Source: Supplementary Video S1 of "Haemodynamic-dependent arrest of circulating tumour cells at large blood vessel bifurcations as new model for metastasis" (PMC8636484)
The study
The authors combine numerical flow simulations, perfused microchannels and mouse perfusion to ask how the geometry and flow at forks of large blood vessels affect circulating tumour cells (CTC).

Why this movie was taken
It is part of the basic description of cell movement in the device, a Y-shaped PDMS channel (semi-circular section, 2 mm diameter) in which one principal channel splits into two secondary channels; the vertex of the fork is called the carina. Walls are coated with type I collagen; there is no endothelial layer in the basic assay. MDA-MB-231 metastatic breast cancer cells carrying GFP (green) stand in for CTC, at 0.5 million cells/mL, pumped at 3 mL/min and recirculated for up to 2 h. Fluorescence microscopy; moving cells can leave green trails. The fork angle, frame interval, scale and moment within the perfusion are not stated for this movie.

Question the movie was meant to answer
What paths do the perfused cells take at the fork, and how do they move in its different regions?

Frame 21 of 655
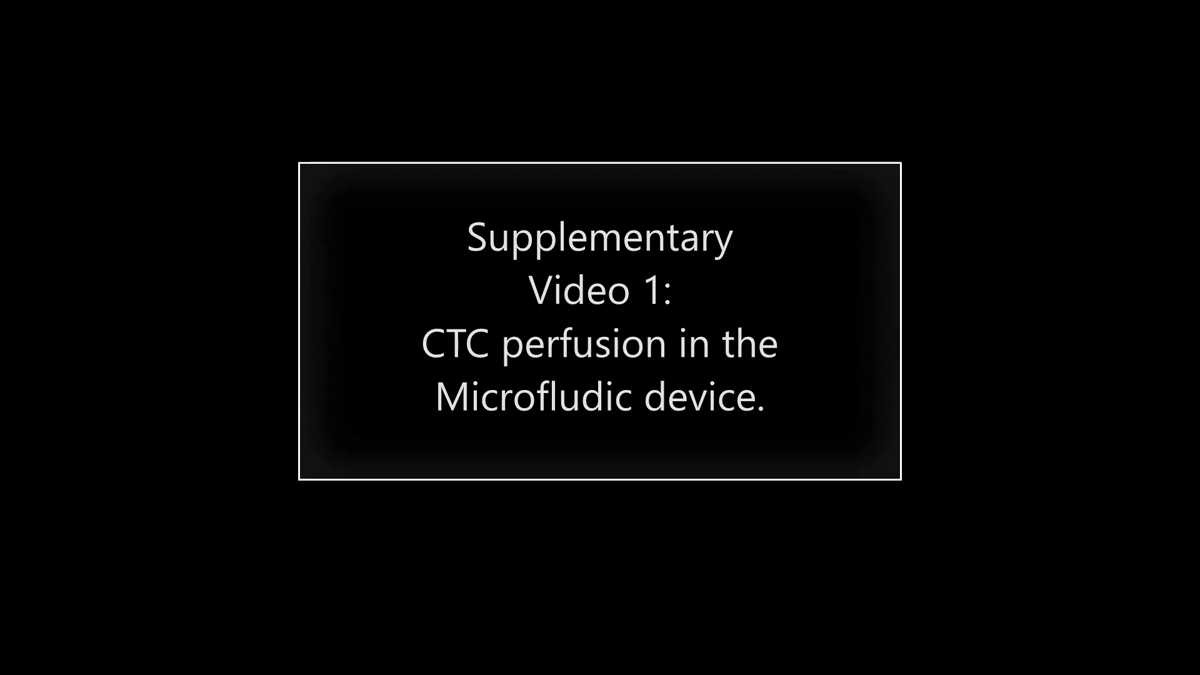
The system is a suspension of metastatic breast cancer cells, MDA-MB-231, carried through a model of a large-vessel fork. Each cell makes GFP, so its fluorescence reports where the cell body is, not whether it is adhering or signalling. In suspension these cells are typically round and roughly 15-20 µm across, tiny beside the 2 mm channel, so they should not plug it as they might a capillary. To stop, a cell must come close to the wall and bind before flow pulls it away. Here the wall offers type I collagen, which such cells can grip through integrins such as α2β1, with no endothelium in between.

At 3 mL/min the mean speed in the principal channel works out near 30 mm/s, which should give laminar flow, fast in the core and slow at the walls. Where the stream divides, the carina should create a stagnation point, with low speed right at the vertex and steep shear beside it. The experiment asks whether cells simply follow the dividing streams or slow, touch and linger in particular regions.

So far only the title card is present, with no cells or channel, so neither flow nor adhesion can yet be judged.

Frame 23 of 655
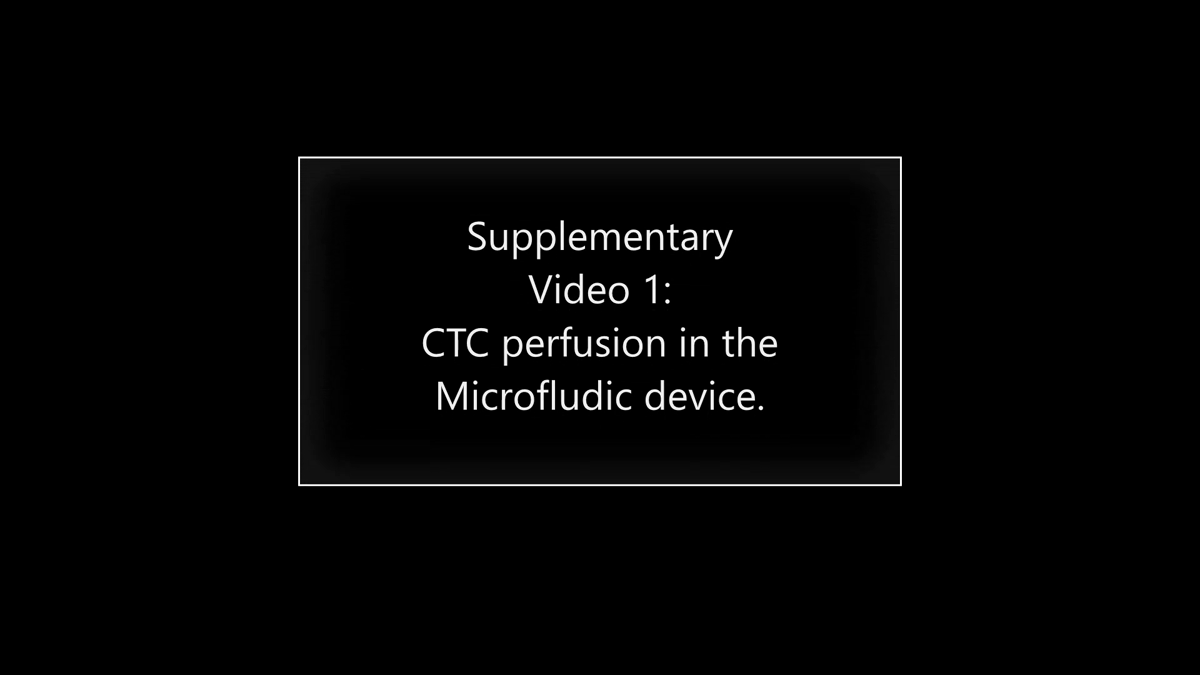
The tumour cells and the channel have still not come into view, because the opening title card is only finishing its animation. This interval therefore carries no information about how the cells travel, whether they touch the collagen wall, or how they divide at the carina. The lack of GFP signal here belongs to the card and does not mean that the channel is empty or that cells have failed to attach. The expectations set out earlier, fast transport in the core and slower, wall-near movement around the carina, remain untested.

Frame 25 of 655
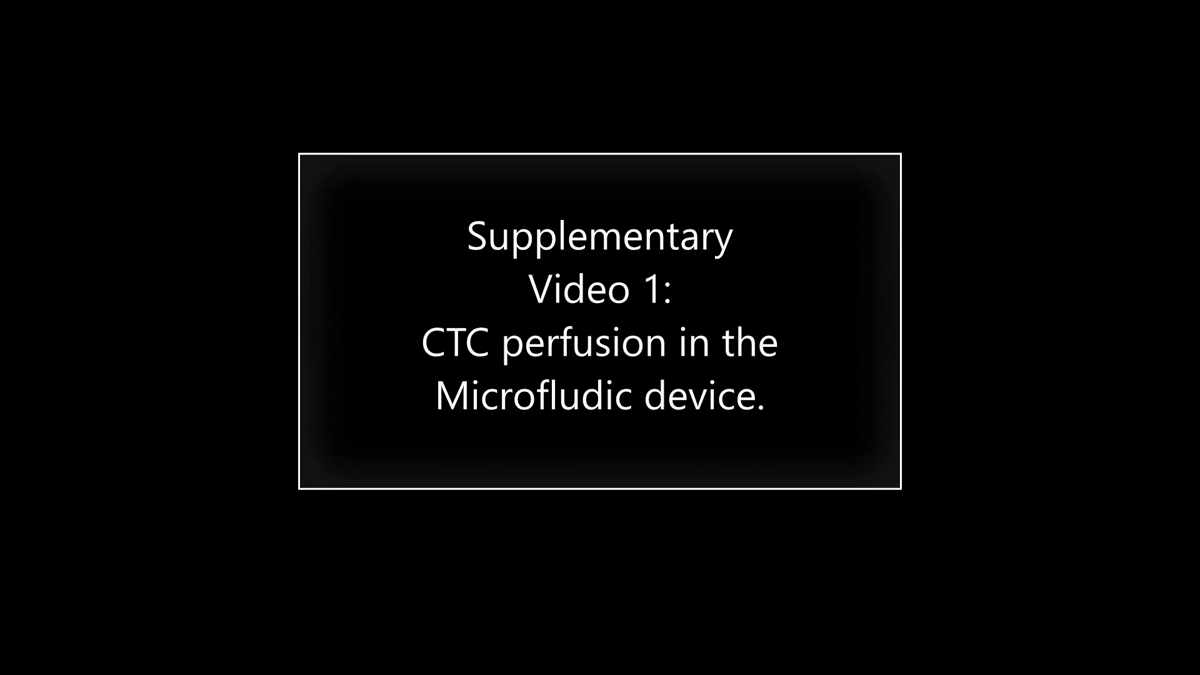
The tumour cells and the fork are still out of view: only the opening card is on screen, so this interval shows nothing about transport, wall contact or arrest.

One point will matter once the cells appear. At the mean speed estimated earlier, a cell in the principal channel would travel about 3 mm in a 0.1 s exposure (an assumed value), so its GFP would be smeared into a long, faint trail or lost altogether. A cell slowed near the wall should leave a shorter, brighter trail, and a held cell should stay a compact spot. The most visible cells may therefore be the slow minority rather than a fair sample of the stream. A compact spot would need to stay in place over successive frames before it could suggest adhesion to collagen, and even then it could be a cell lingering in slow flow.

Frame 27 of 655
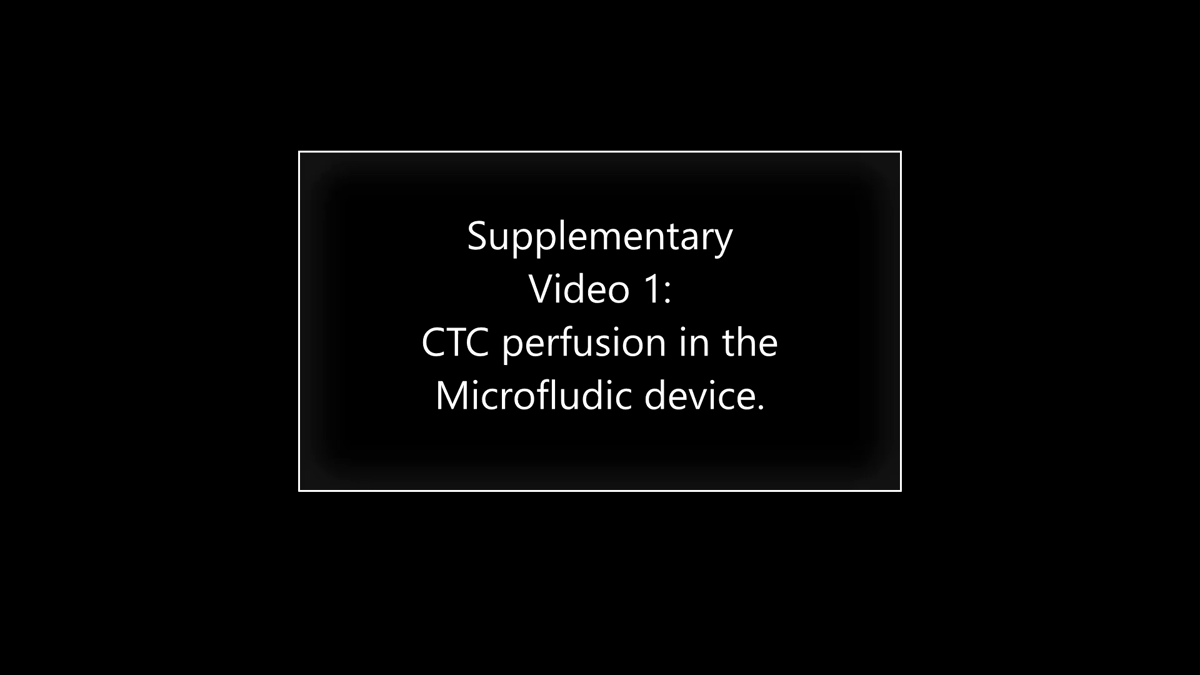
The tumour cells and the fork are still hidden behind the title card, so this interval adds no evidence on their paths, speed or wall contact.

One further expectation can be set out for when they appear. A suspended cell of this size should sink at only about 10 µm/s (my estimate, assuming it is slightly denser than a watery medium). At the mean speed worked out earlier, it would cover 30 mm of channel in about a second while sinking by less than its own diameter. Settling should therefore bring few core cells to the collagen during one pass. Cells that touch the wall would more likely be those already travelling beside it, or those whose streamlines run close to the carina. Recirculation would give each cell repeated chances, but none of this can be tested yet.

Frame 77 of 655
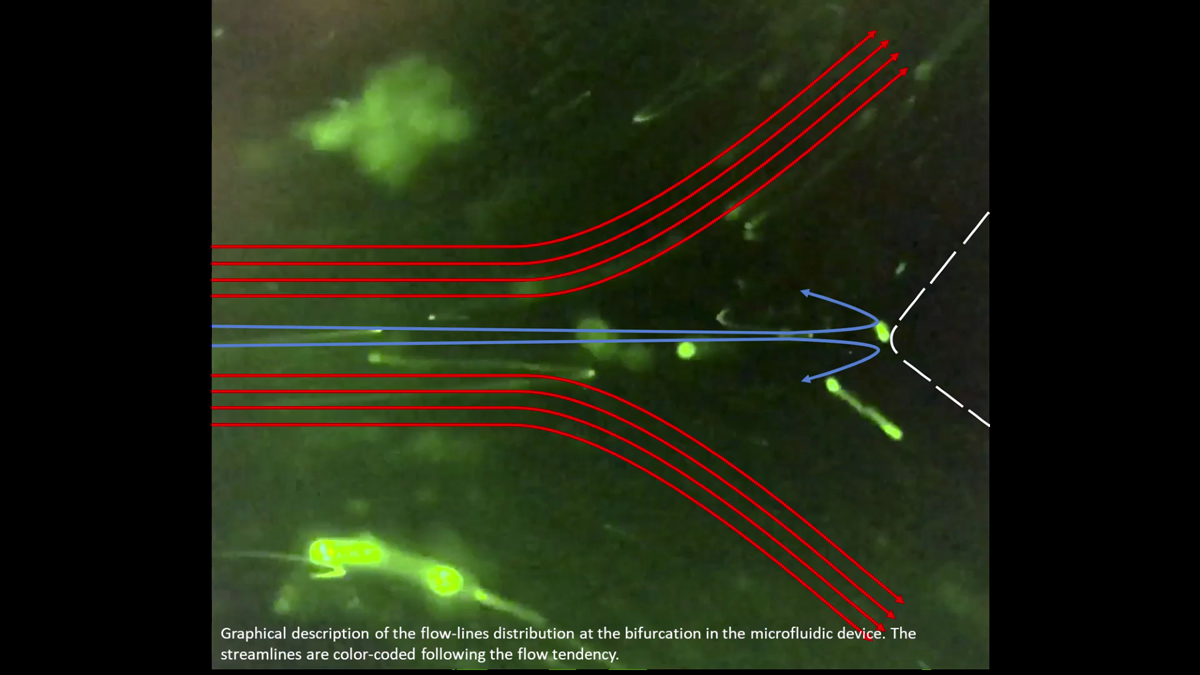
Tumour cells now appear at the fork in an annotated still, and their trails already show the flow reversing. Near the midline of the principal channel one trail runs downstream, turns sharply and runs back, and another hooks round on the way to the carina. Cells therefore reversed within one exposure, at least some of them well upstream of the carina, so the stream was not steady and pulsatile pumping is a likely cause.

One GFP-bright, oval cell sits beside the vertex and a round one lies upstream, both compact, while other cells leave thin trails. The compact cells may be slow or held, but a still cannot separate these. Two bright spots joined by a fainter band beside the carina's flank are probably one cell pausing at both ends of a stroke. Larger GFP patches on either side of the principal channel are probably clumps, some at another depth.

The drawn lines are the authors' reading: outer streams enter the branches, while central ones reach the carina and turn back. A dividing stream should make slow fluid at the vertex and send it sideways. Reversal far from the vertex means that turning back need not be caused by the carina. Adhesion cannot be judged here.

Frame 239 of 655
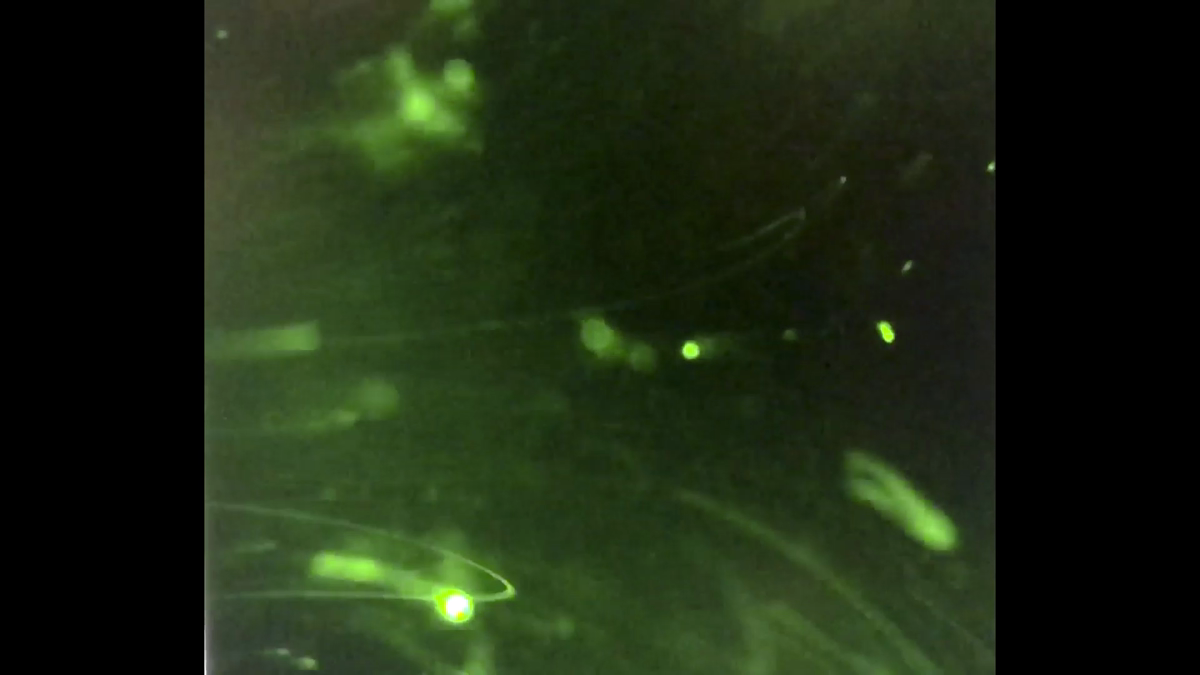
Tumour cells that reach the carina are turned aside into a branch, while a few nearby cells stay in place. One mobile cell comes within about a cell width of the carina cell (frame 221), then moves out along the carina's flank, past a fainter fixed spot, and down that branch by frame 231. A larger bright cell or cluster moves into the other branch (frames 235–239). For that first cell, coming this close was not enough for capture.

The oval carina cell, the round cell upstream and the blurred pair keep their places through about five swings of the side clumps, so attachment is likely. The case is stronger for the round cell, which neighbours streak past; the carina cell sits at the dead end of the traffic, where flow may pull on it little. The bond is unseen. In one static assay MDA-MB-231 adhered best to fibronectin and not well to collagen (PMC3146943), so integrin-collagen binding is only a candidate.

Hairpin trails toward a branch and at the side of the principal channel show reversal away from the carina too, which favours a pulsing pump over rebound; 30 mm/s can only be a mean. Hairpin limbs lie apart, so cells do not exactly retrace their paths. The two side clumps swing in step, as a shared pulse would make them.

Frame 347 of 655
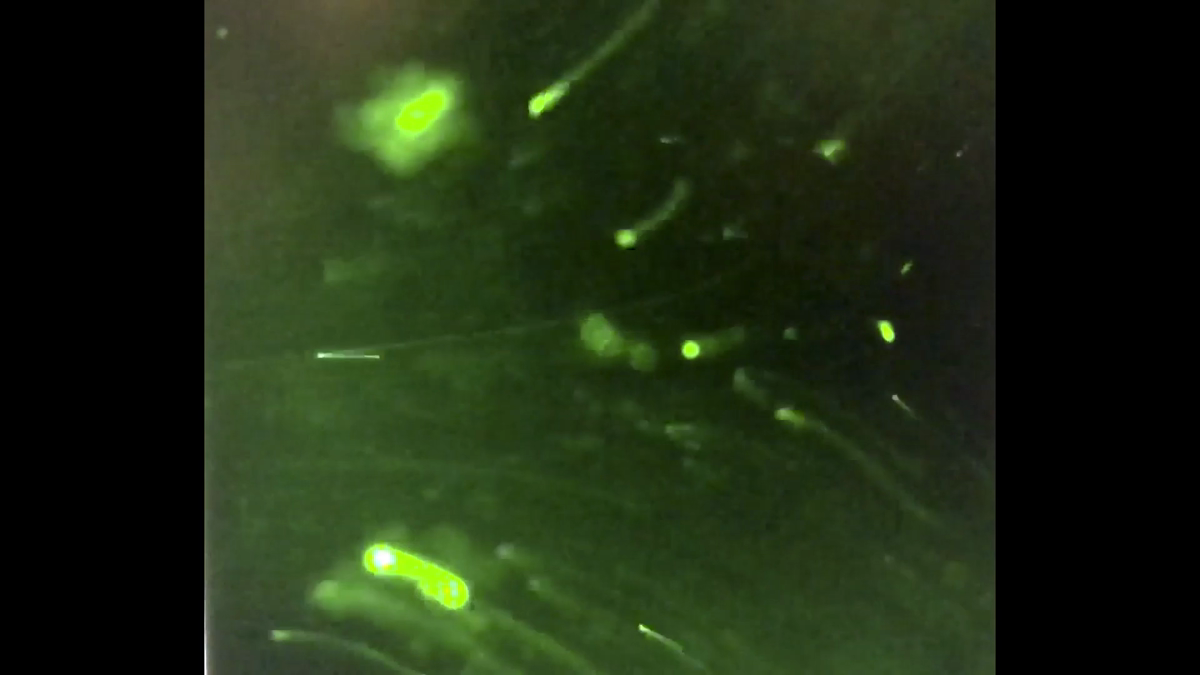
The tumour cells separate into a held group near the carina and a mobile group driven by the pulse. The carina cell, the round cell upstream, the blurred pair and two fainter spots near the carina keep their places through at least nine more swings, which strengthens the case for firm attachment. None has visibly rolled, crawled or spread, and no clear new cell has joined them.

A second mobile cell shows what usually happens at the carina: it doubles back just upstream of the vertex (frames 243–245), then slides along the flank into a branch (frames 247–251). The pulse makes it reverse, but the dividing stream still carries it on.

Mobile cells on both sides of the midline leave trails with bright ends, where they probably pause as the flow reverses. This shared timing favours pump-driven reversal over collisions with the wall. Repeated slowing could give wall-near cells extra time to bind, though no capture is seen.

The bright side clump swings bodily along the local flow: both its ends move, by roughly four cell widths or more, and its dumbbell outline is probably motion blur with pauses at both ends. The opposite clump lies at nearly the mirror position across the midline and swings in step with it. Loose tethers could hold both, but mirrored slow regions of the flow could trap them equally well.

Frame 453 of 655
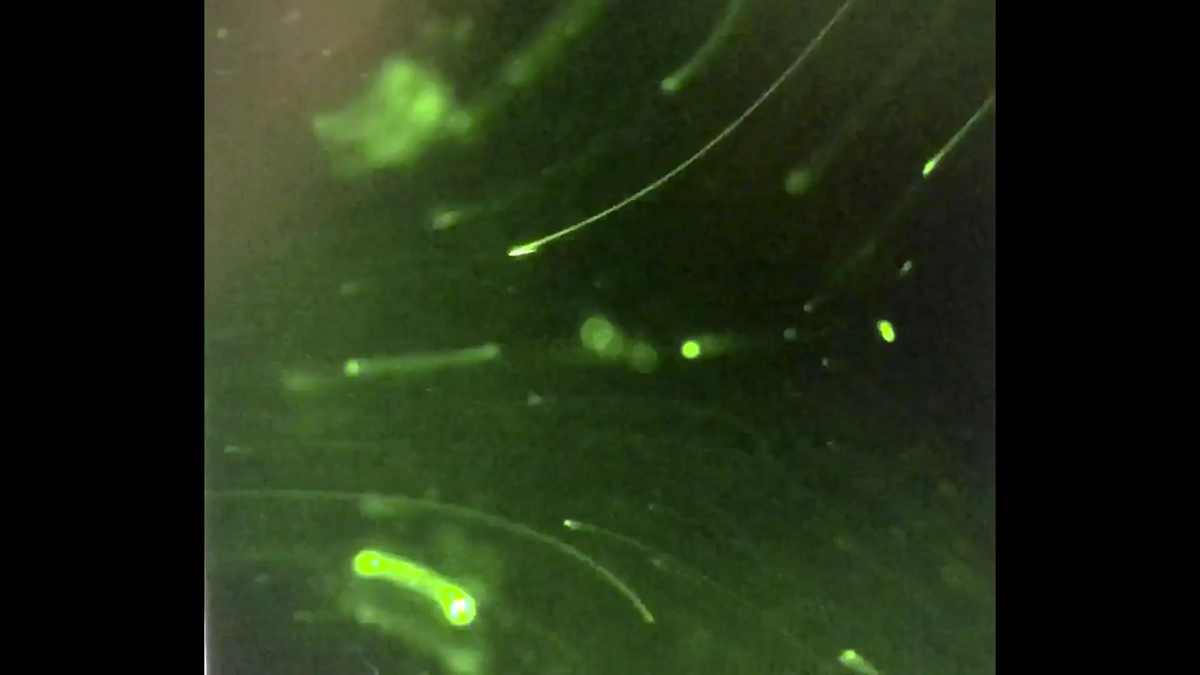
The tumour cells remain in the same two states: a small held group near the carina, and a mobile population that the pulse keeps replacing. The held cells keep their places and outlines, the carina cell oval and the upstream one round. A mobile cell doubles back close to the blurred pair in projection, but its trail is sharp while the pair is blurred, so the two are probably at different depths and the trail does not test how fast the fluid moves beside the pair.

No bright cell is captured or released. One faint speck, much dimmer than the held cells and smaller than the round one, is seen on the carina's flank inside one branch after cells pass there, and from about frame 441 it stays in place. It could be a fragment that has stuck, a dim cell at another depth, or debris. A similarly faint signal was there early in the live view and had faded, so a fresh arrest is not certain.

Mobile cells follow the dividing flow. Near the midline of the principal channel they shuttle along nearly straight lines toward the carina, while off-axis cells sweep along arcs into or out of either branch. Hairpins and bright ends fit a stroke-and-return pulse, sometimes with a second brief reversal. Both side clumps shift back and forth together and persist, so the opposite one's alternation between compact and spread shows no lasting dispersal.

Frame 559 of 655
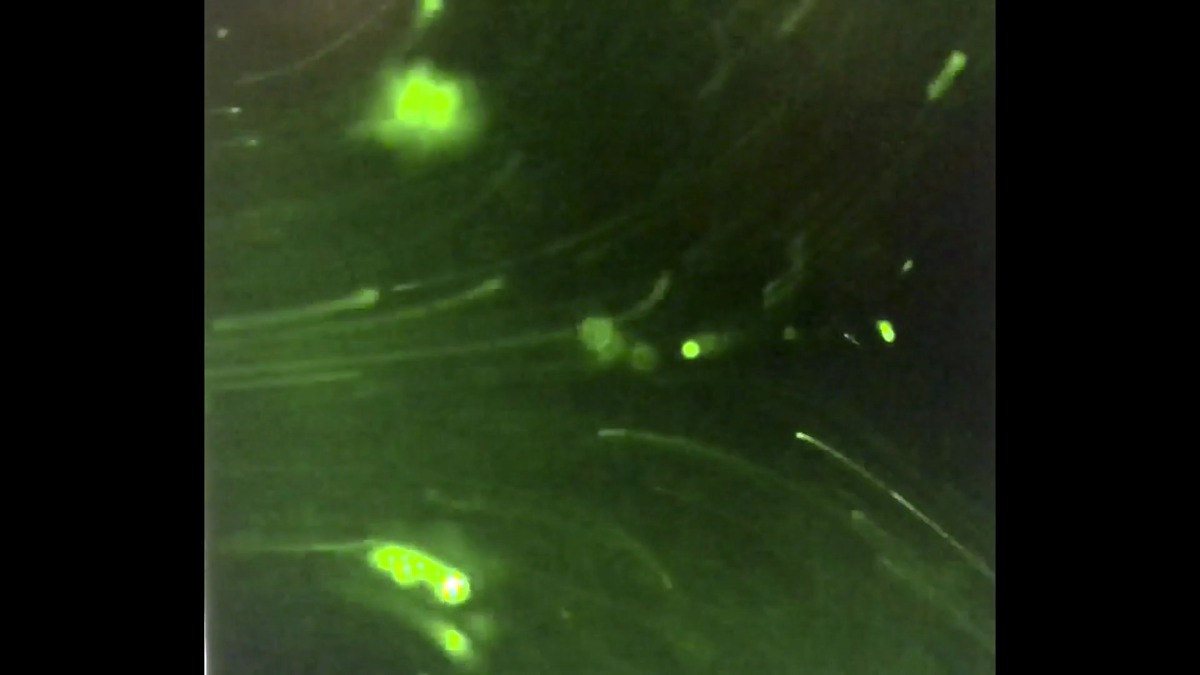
The same tumour cells remain held near the carina, while the pulse keeps moving and replacing their free neighbours. The carina cell, the round cell upstream and the blurred pair have neither shifted nor spread. A mobile cell doubled back beside the pair in projection and was gone later in the cycle, but it was in sharper focus than the pair, so it may have passed at another depth and says little about capture there.

Net transport shows through the oscillation. A cell near the midline steps toward the fork and, before reaching the pair, moves about four cell widths to one side (frames 455–465). In a weak phase of the pulse, free cells trace short zigzags with their limbs set apart sideways; in stronger phases they make long sweeps. Just upstream of the carina, paths bend away from the midline toward a branch. Right at the vertex a small bright speck, smaller than a cell, only creeps (frames 555–559), the clearest sign here of slow fluid where the stream divides.

The bright side clump is compact in the weak phase and elongated in stronger ones, supporting motion blur over stretching. The opposite clump swings in step with it. Loose tethering remains possible, but their mirrored places also fit trapping in paired slow or recirculating regions.

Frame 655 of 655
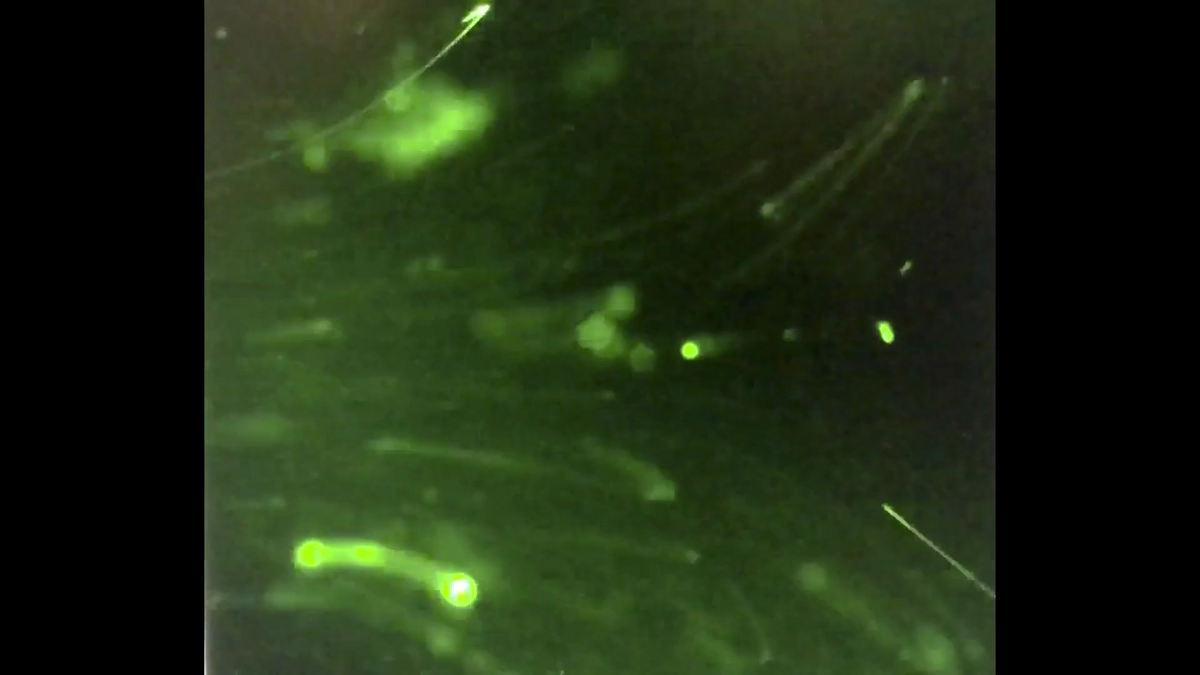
The recording ends with the tumour cells still divided between a few held near the carina and many carried back and forth by the pulse. The oval carina cell, which could be one elongated cell or a close pair, the round cell upstream and the blurred pair have kept their places, so attachment remains likely, though no mobile cell ever passes over the carina cell and it may be sheltered. A rounded signal now touches the pair, but a faint band links it to another spot upstream and it was absent earlier in this cycle. It is probably a mobile cell pausing at both ends of a stroke, not a capture.

The small speck beside the carina shows the dividing stream at its slowest: it creeps off the vertex and along the flank, about five cell widths in all, into one branch by frame 581, with back-and-forth jitter but net progress. Farther out, cells in both branches still make long sweeps, some with bright ends where they reverse.

The bright side clump lengthens, shortens and lengthens between successive exposures while the opposite one spreads, so neither shows lasting growth or breakup. Because the bright held cells were in place from the start and none was seen being captured, this movie shows persistence near the carina but not how their arrest began.

